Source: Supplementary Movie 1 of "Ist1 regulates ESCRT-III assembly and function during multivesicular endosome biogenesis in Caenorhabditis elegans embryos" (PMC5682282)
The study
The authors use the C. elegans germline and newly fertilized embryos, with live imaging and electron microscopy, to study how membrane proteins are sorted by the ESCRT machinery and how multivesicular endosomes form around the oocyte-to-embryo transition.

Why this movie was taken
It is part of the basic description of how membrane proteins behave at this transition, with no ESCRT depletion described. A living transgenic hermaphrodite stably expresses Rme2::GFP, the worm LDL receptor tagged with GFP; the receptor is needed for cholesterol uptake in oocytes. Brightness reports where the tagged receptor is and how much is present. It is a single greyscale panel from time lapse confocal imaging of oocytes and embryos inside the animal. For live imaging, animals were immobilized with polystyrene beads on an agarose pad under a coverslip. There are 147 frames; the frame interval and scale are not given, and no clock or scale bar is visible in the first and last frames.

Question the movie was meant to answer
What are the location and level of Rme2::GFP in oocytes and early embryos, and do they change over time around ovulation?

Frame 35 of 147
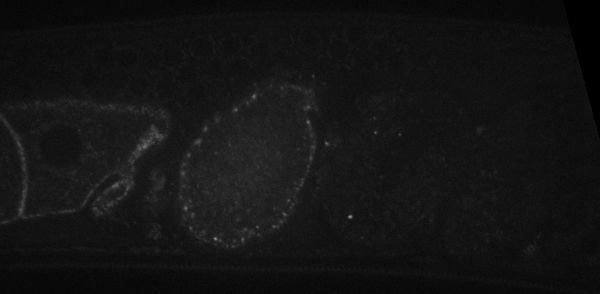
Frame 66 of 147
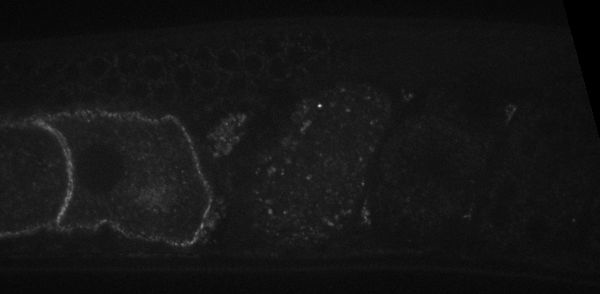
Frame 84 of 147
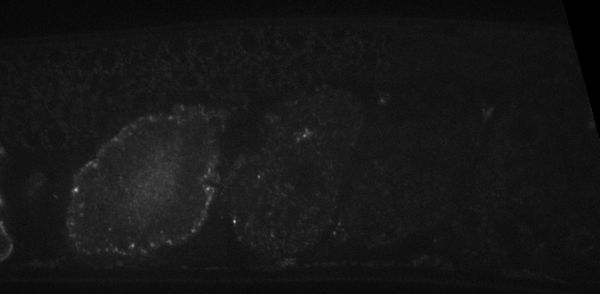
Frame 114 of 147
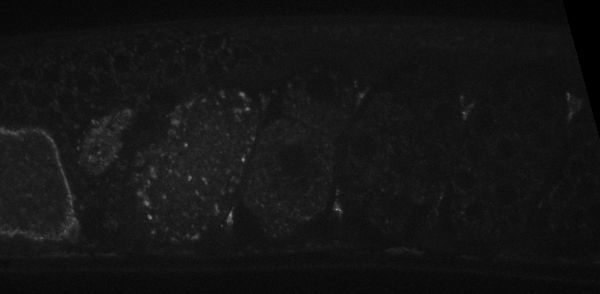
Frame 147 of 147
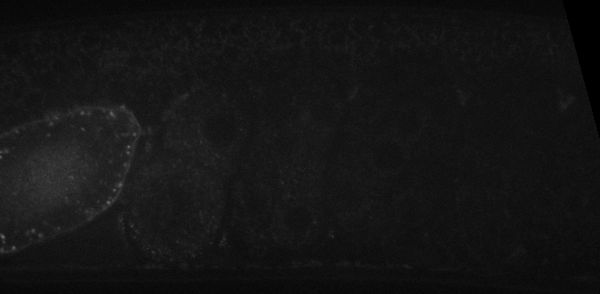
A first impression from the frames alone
Receptor clustering begins during entry, while the oocyte is still passing the neck. Seen: at frame 34 the first oocyte is still joined to a pinched neck but already has cortical beads; in the third the outline turns grainy at 143-144 as its front enters the tissue, and beads lie inside a thin line at 147. The oocyte behind the first keeps a continuous rear membrane at frame 34. Known: meiotic maturation precedes ovulation, and sperm entry happens as the oocyte enters the spermatheca. Inference: this timing leaves little delay after sperm contact, so maturation or the mechanical squeeze could start the switch rather than fertilization alone. The lower edge of the first oocyte also looks granular at about frames 21-30, which could be an earlier start or membrane seen at an angle.

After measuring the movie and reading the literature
Yolk receptor gathers into dots at ovulation
In the two ovulations that could be measured well, a worm egg's yolk receptor changed from an even surface coat to bright dots at the edge within one frame of the egg leaving the neck of the sperm-storage chamber, which fits a receptor clean-up already described around egg maturation and ovulation.

The decisive tests for what triggers the change, labelled sperm, a maturation marker and unfertilized ovulated oocytes, are not available here, so the cause remains untested. What can be tested is timing, in one animal with three ovulations.

The yolk receptor does change from an even coat to cortical beads around entry into the spermatheca. Unevenness along the traced rim rises in the first event from 0.18 at frame 33 to 0.29 at 34, with the neck still attached, and to 0.47 at 38. In the second event the pinched frame 83 is still even (0.20) and the released frame 84 is beaded (0.35). So beading while still passing the neck holds in 1 of 2 events, and beading within one frame of release in 2 of 2. The third is cut by the image edge; beads are visible at 144, but the measure falls back at 145.

The granular lower edge at frames 21-30 is not an early start: it is grainy from frame 1, and the next leading oocyte shows the same range.

Front-membrane contrast falls before entry in 2 of 3 events: below baseline from frame 28 in the first and from 81 in the second; in the third only the entry frame, 143, is clearly low. This is weaker than it first looks. In the first event the interface between younger oocytes dips at 28-29 and 33 too, though it recovers at 30-32 while the leading oocyte does not. In the second, much of the ratio's fall comes from brighter cytoplasm.

Squeezing is unlikely to be enough. One neighbour folded into the same neck keeps a continuous rim and mostly few interior beads, with exceptions at 34 and 47-48; it is immature, so this control is weak. Sperm contact cannot be excluded for the beads: most of the egg is inside the spermatheca by then, and a frame lasts about a minute (inferred from embryo stages).

The best-supported reading is an endocytic wave timed by maturation and ovulation. That is largely known. The source paper places a first wave coincident with ovulation, but says of Rme2 only that it is internalized after ovulation. The MVB-12 paper reports all RME-2::GFP internalized within 20 minutes. The MARC-3 paper, the nearest, reports RME-2 in endosomes of maturing oocytes just before fertilization. The Cav1 movies cannot test it. What is left as new is a timing detail: beads within a frame of neck passage, 2 of 2.

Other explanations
1. Sperm contact triggers bead formation. FOR: beads appear with most of the oocyte inside the spermatheca; about 1 min per frame (inferred) allows sperm entry. AGAINST: rim fall before entry in 2 of 3 events, with the limits above; published pre-fertilization endosomal RME-2. 0.25 for the process; not excludable for the beads alone.
2. Mechanical squeeze. FOR: beads at 34 while pinched. AGAINST: event 2 has none while pinched at 83; beads lie around the egg, not at the neck; one neighbour folded into the neck keeps a continuous rim, though it is immature, so this is a weak control and its bead density rises at 47-48. 0.07.
3. Optics or a tilted membrane. FOR: sharpness and brightness steps. AGAINST: beads persist, move inward and start in blurred frames. 0.03 for the beads; about 0.35 that it accounts for much of the early rim fall.
4. Granular lower edge as early start. AGAINST: present from frame 1 and in the next oocyte. Rejected.

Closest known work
PMC10817901 (MARC-3, 2024; opened in part), nearest: "GFP-tagged RME-2 accumulated in the endosomes of maturing oocytes just before fertilization"; MARC-3 itself is internalized during maturation and ovulation. Same: receptor moves before or around sperm entry. Differs: no frame-by-frame RME-2 onset in the passages read; its Supplementary Fig. 2A was not seen.
PMC1978536 (MVB-12, 2007; opened in part): whole RME-2::GFP pool internalized within 20 min of ovulation to RAB-5 endosomes; onset not resolved in the passages read.
PMC5682282 (source, opened): first wave coincident with ovulation.
Left as new: only the timing detail, beads within a frame of neck passage (2 of 2).

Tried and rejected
Whole-box spot counts discarded: they include neighbour and debris and peak at 21-27, before ovulation, with overall brightness and sharpness. Lower-edge early start: rejected. Neck squeeze: disfavoured by one neighbour and by frame 83. Cav1 movies as replicates: unsuitable. Nuclear contrast as maturation clock: flat near 0.5 to frame 32. Searches for unfertilized ovulated oocytes: nothing decisive found. My first version said rim loss preceded beads clearly in three events; narrowed to two after rechecking baselines in a check.

